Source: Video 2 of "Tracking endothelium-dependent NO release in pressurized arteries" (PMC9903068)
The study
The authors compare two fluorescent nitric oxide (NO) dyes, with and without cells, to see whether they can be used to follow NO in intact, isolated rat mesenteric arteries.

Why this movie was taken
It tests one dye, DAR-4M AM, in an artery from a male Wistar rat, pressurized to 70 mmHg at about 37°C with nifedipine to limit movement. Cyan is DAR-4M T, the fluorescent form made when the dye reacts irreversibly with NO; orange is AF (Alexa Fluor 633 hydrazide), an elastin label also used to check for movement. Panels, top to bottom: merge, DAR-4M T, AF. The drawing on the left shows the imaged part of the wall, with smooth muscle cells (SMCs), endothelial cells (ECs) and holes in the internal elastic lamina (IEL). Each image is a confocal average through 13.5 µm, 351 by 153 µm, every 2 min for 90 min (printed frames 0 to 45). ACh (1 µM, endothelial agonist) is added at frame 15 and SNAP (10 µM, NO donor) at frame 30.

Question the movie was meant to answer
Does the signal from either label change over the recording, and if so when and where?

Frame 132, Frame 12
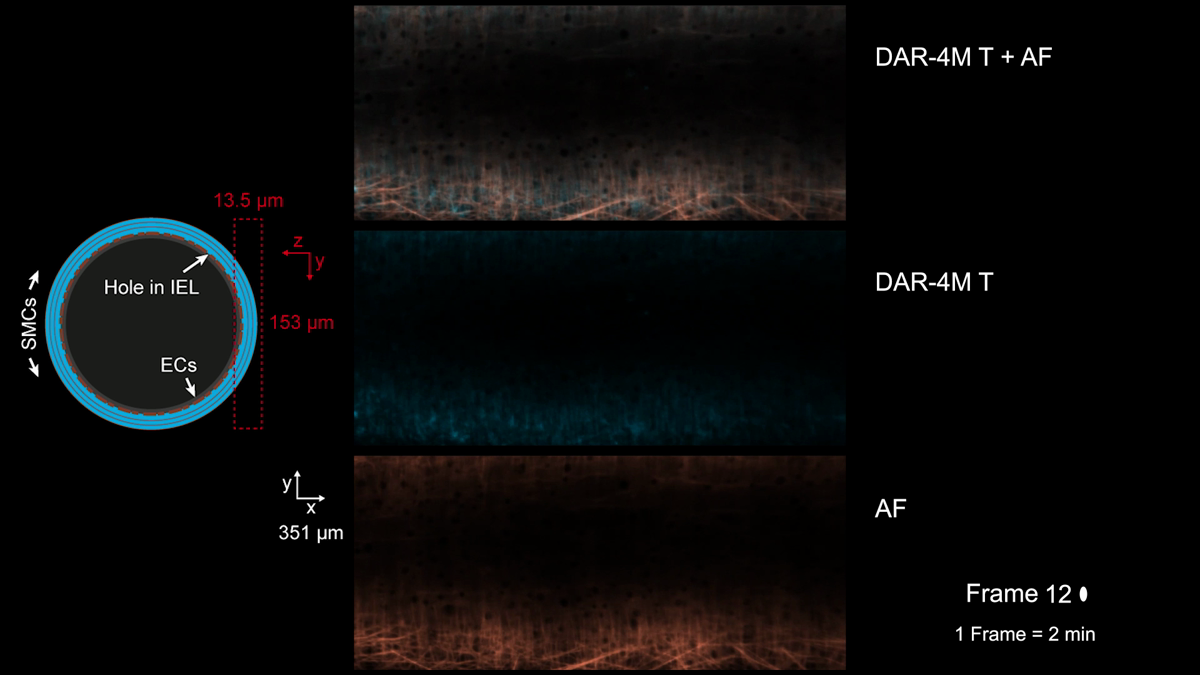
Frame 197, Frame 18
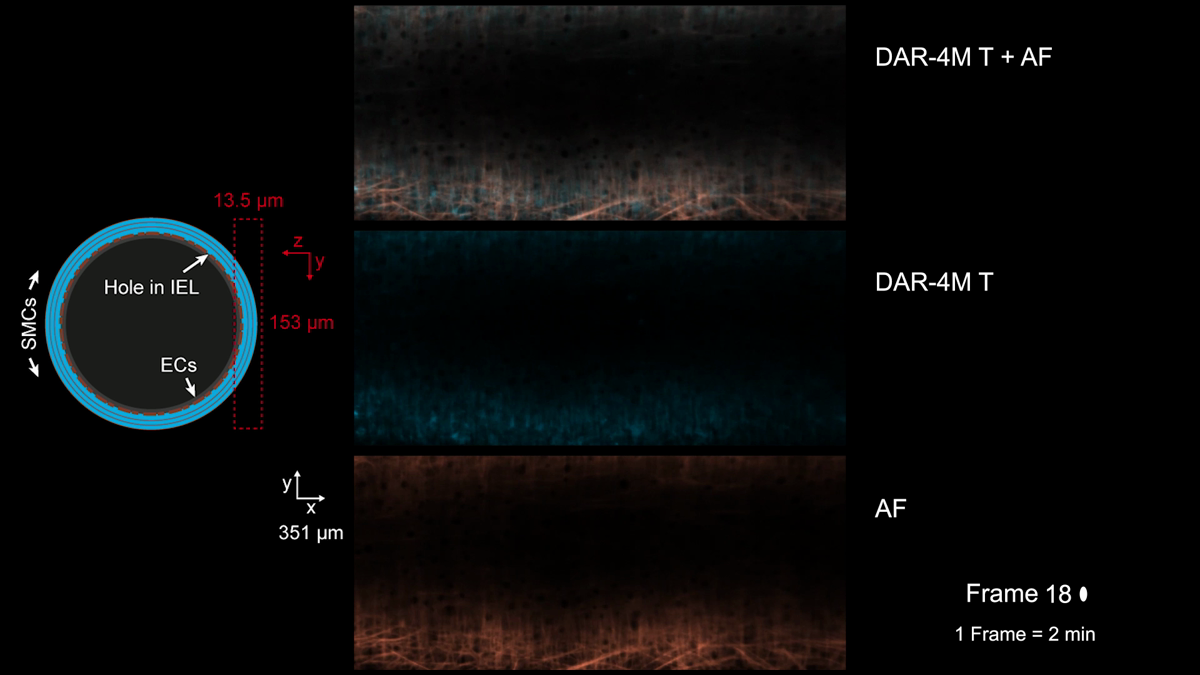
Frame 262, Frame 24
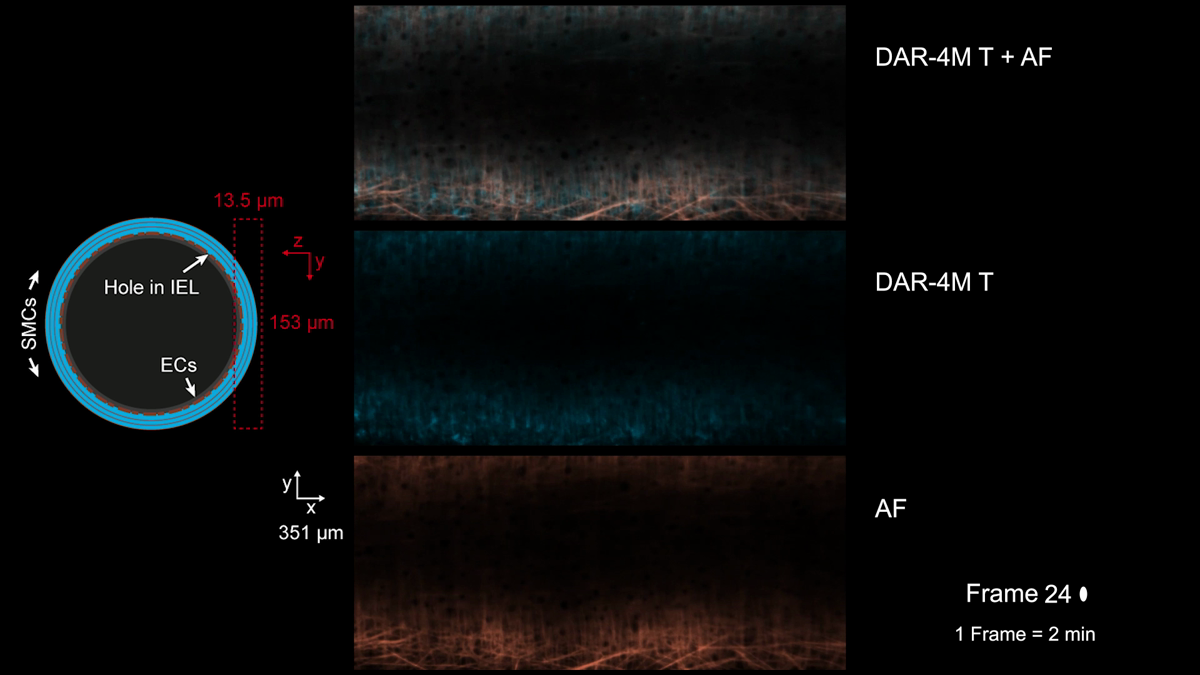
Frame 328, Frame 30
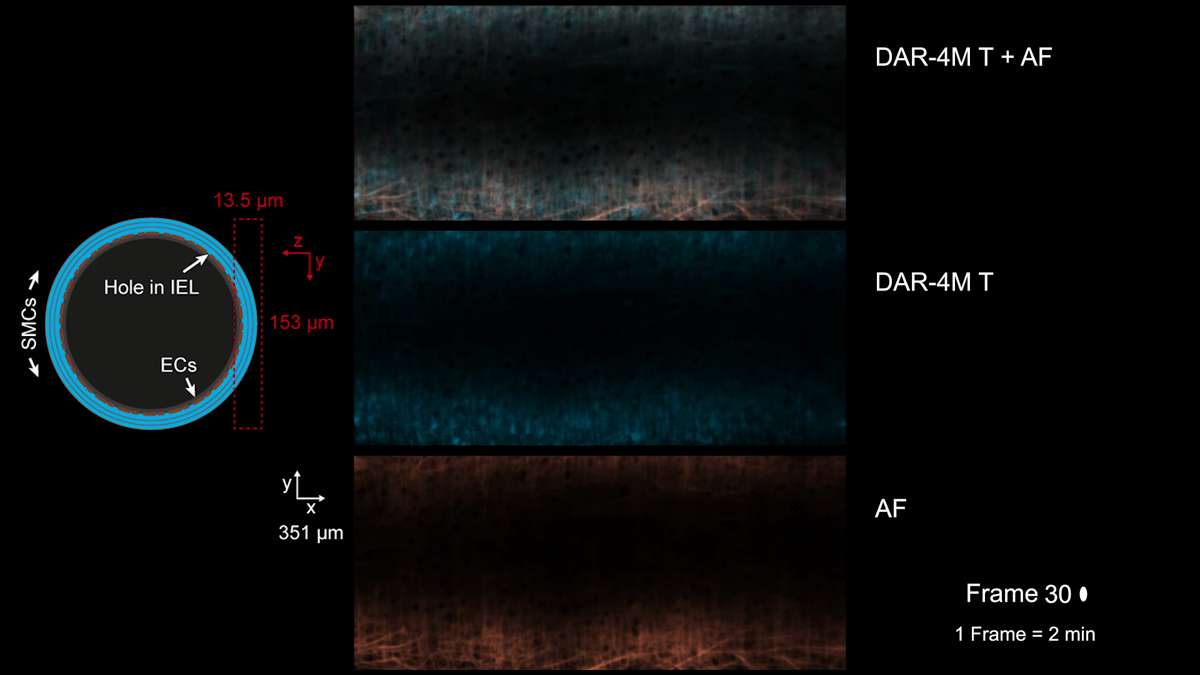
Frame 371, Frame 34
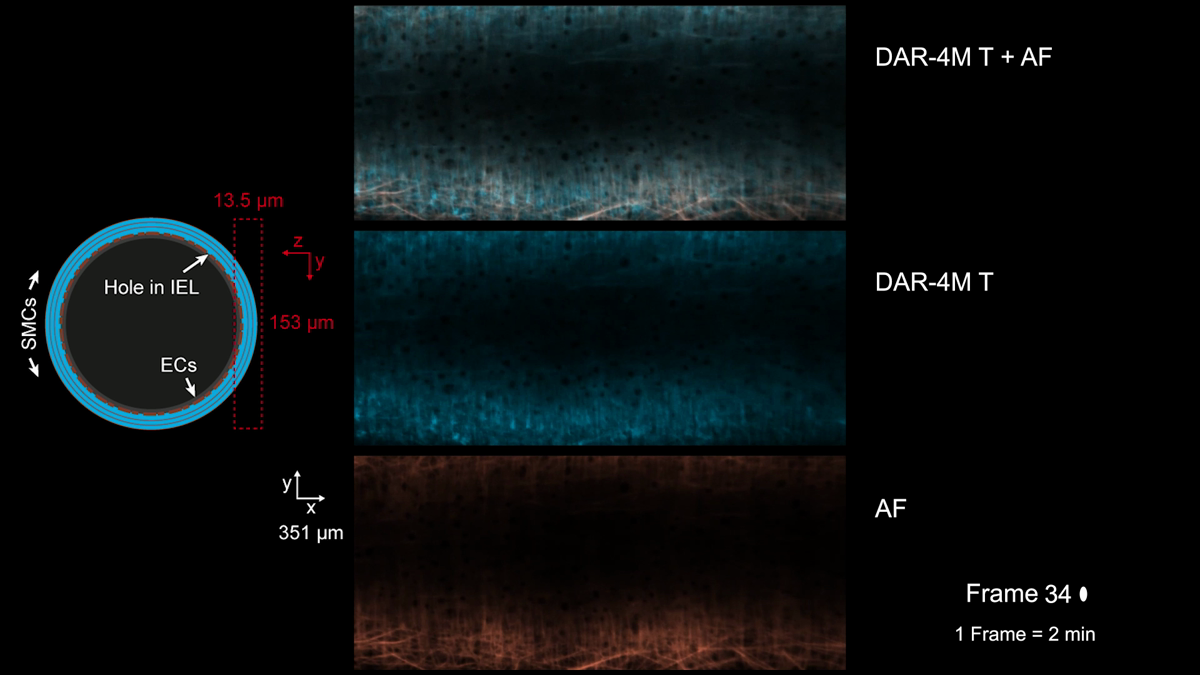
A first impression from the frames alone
Lamina holes stay dark in DAR-4M T at nearly constant contrast while the signal rises several-fold. Seen: DAR-4M T shows the AF-defined holes as dark discs before SNAP. After SNAP the sheet and the hole interiors brighten together, and the notes measure holes about 25-30% dimmer before and about 30% dimmer after. Inference: if the starting contrast were only elastin autofluorescence and new product formed only in cells above and below, the holes should have lost relative contrast as product built up. Constant contrast suggests that much of the new signal has the same spatial distribution as the early signal, so either product associates with the lamina from the start or the lamina shapes the light from cells multiplicatively. It also means any cell projections inside the holes are not brighter than the sheet, although holes are where endothelium and muscle can make contact. A probe meant to be intracellular would then partly report an extracellular or interface pool.

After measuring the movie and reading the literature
New nitric oxide dye signal follows elastin pattern
In one rat artery loaded with a dye meant to report nitric oxide inside cells, the glow added before and after an NO donor was weaker at the holes of the elastin sheet between the cell layers, so part of the response probably comes from dye in or on that sheet, though its depth was not measured.

What is missing comes first. The question is which layer of the wall lights up, and an averaged display movie of one artery has no depth. No unloaded, de-endothelialised or isolated-elastin control could be run, and there is no second DAR-4M movie.

The internal elastic lamina is a perforated elastin sheet between endothelium and muscle. The first reader saw that its holes stay dark in DAR-4M while the signal rises several-fold, and argued that the new signal shares the lamina's pattern.

The observation holds, with a limit. For 215 holes found only in the elastin label, DAR-4M contrast was 0.269 before ACh and 0.283 at the end. The early figure depends on clipped black levels, and holes chosen on early DAR frames fell from 0.375 to 0.318. Strict constancy is therefore not shown.

The increment avoids the offset. New signal was 29% weaker in holes both up to the late ACh period and over SNAP, and zero at random places. Over SNAP 212 of 215 holes gained less than their surroundings, although only 155 stand out singly from random places. Darker holes in the elastin label gained less (rho 0.86). Constant autofluorescence with product only in cells is thus excluded for this artery, in line with the authors' statement of no autofluorescence or crosstalk. Optical shaping is unlikely because muscle faces the objective, an inference.

What remains is product in the lamina or in a thin pool on it. I do not give a fraction: the ratio to elastin contrast moves from 0.75 to 0.98 with hole choice or offset, and Movie S1 can give 0.76. Coarse elastic fibres are only weakly marked, which counts against equal labelling of all elastin.

In S1, with Cu2FL2E, contrast falls (0.407 to 0.342, or 0.301 to 0.247 with AF-defined holes) and the increment is less lamina-like, 0.186 or 0.113. The measure can therefore fall, and this fits the authors' view that elastin-bound Cu2FL2E does not respond. It is one artery against one.

The paper states that DAR-4M labels elastin and supplies much of the fluorescence, but Figs 7-11 do not locate the rise. Whether dye reacts in the lamina or product leaves cells and binds there is untested. What the projections inside holes do is also untested. DAF dyes are known to mark elastin-rich matrix (PMC10742054); this is a new case, useful as a caution for reading whole-field DAR-4M ratios as cellular NO.

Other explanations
1. Constant elastin autofluorescence or AF bleed-through, with new product only in cells: about 2%. Predicts zero increment contrast; found 0.286; authors saw neither autofluorescence nor crosstalk.
2. Display artefact as the whole cause: about 5%. Clipping does spoil the early ratio, but not the increment; panel means follow Fig. 7B roughly linearly. Modest nonlinearity is not excluded.
3. Lamina shaping cell light multiplicatively: about 5-8%. Muscle faces the coverslip, so its light does not cross the lamina; endothelial light attenuated by elastin would make holes brighter. Back-scatter untested.
4. Cells or a thin pool lying on the lamina but absent at holes: about 15-20%. The average through 13.5 µm cannot separate it; longitudinal folds in AF also appear in the increment (1.14 against 1.23), which fits this or the lamina itself.
5. Focus or motion: about 1%.

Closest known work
PMC10742054 (opened), the nearest: DAF-FM DA in zebrafish is extracellular and matches elastic fibres in the bulbus arteriosus, not endothelium or muscle. It cites Rodriguez et al. 2005 (not opened): DAF-2 T light in rat aorta comes mainly from elastic laminae. Same: a cell-loading diamino NO dye reports from elastin-rich matrix. Left as new: a different dye (DAR-4M), a resistance artery, and a time-resolved increment measured at lamina holes.
PMC9903068 (opened, source): static elastin label and hole shadow are stated; the location of the rise is not.
PMC3656859 (searched inside): DAF-FM in rat aorta, no mention of elastin.
PMC3554626 (abstract only): lamina holes as sites of endothelial projections.
Ten searches (19-22, 26-28, 32, 33, first in that list included) found no report of this measurement; coverage is titles and abstracts of open papers only.

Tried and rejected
1. Plain hole contrast as proof: downgraded, offset-dependent.
2. Increment/AF ratio as lamina fraction: withdrawn, 0.75 to 0.98 by choice of holes or offset, and 0.76 in dye-defined S1.
3. S1 as a clean negative control: rejected; its increment is still above zero, its AF is dim, and result depends on hole choice.
4. Shift of new product from lamina to cells during SNAP: no clear trend.
5. Bright holes as active projections: 3 of 215 over SNAP, consistent with noise; blur means small or dim projections are not excluded.
6. Coarse elastic fibres: weak label, inconclusive under bright cells.
7. First registration script failed and was rerun.

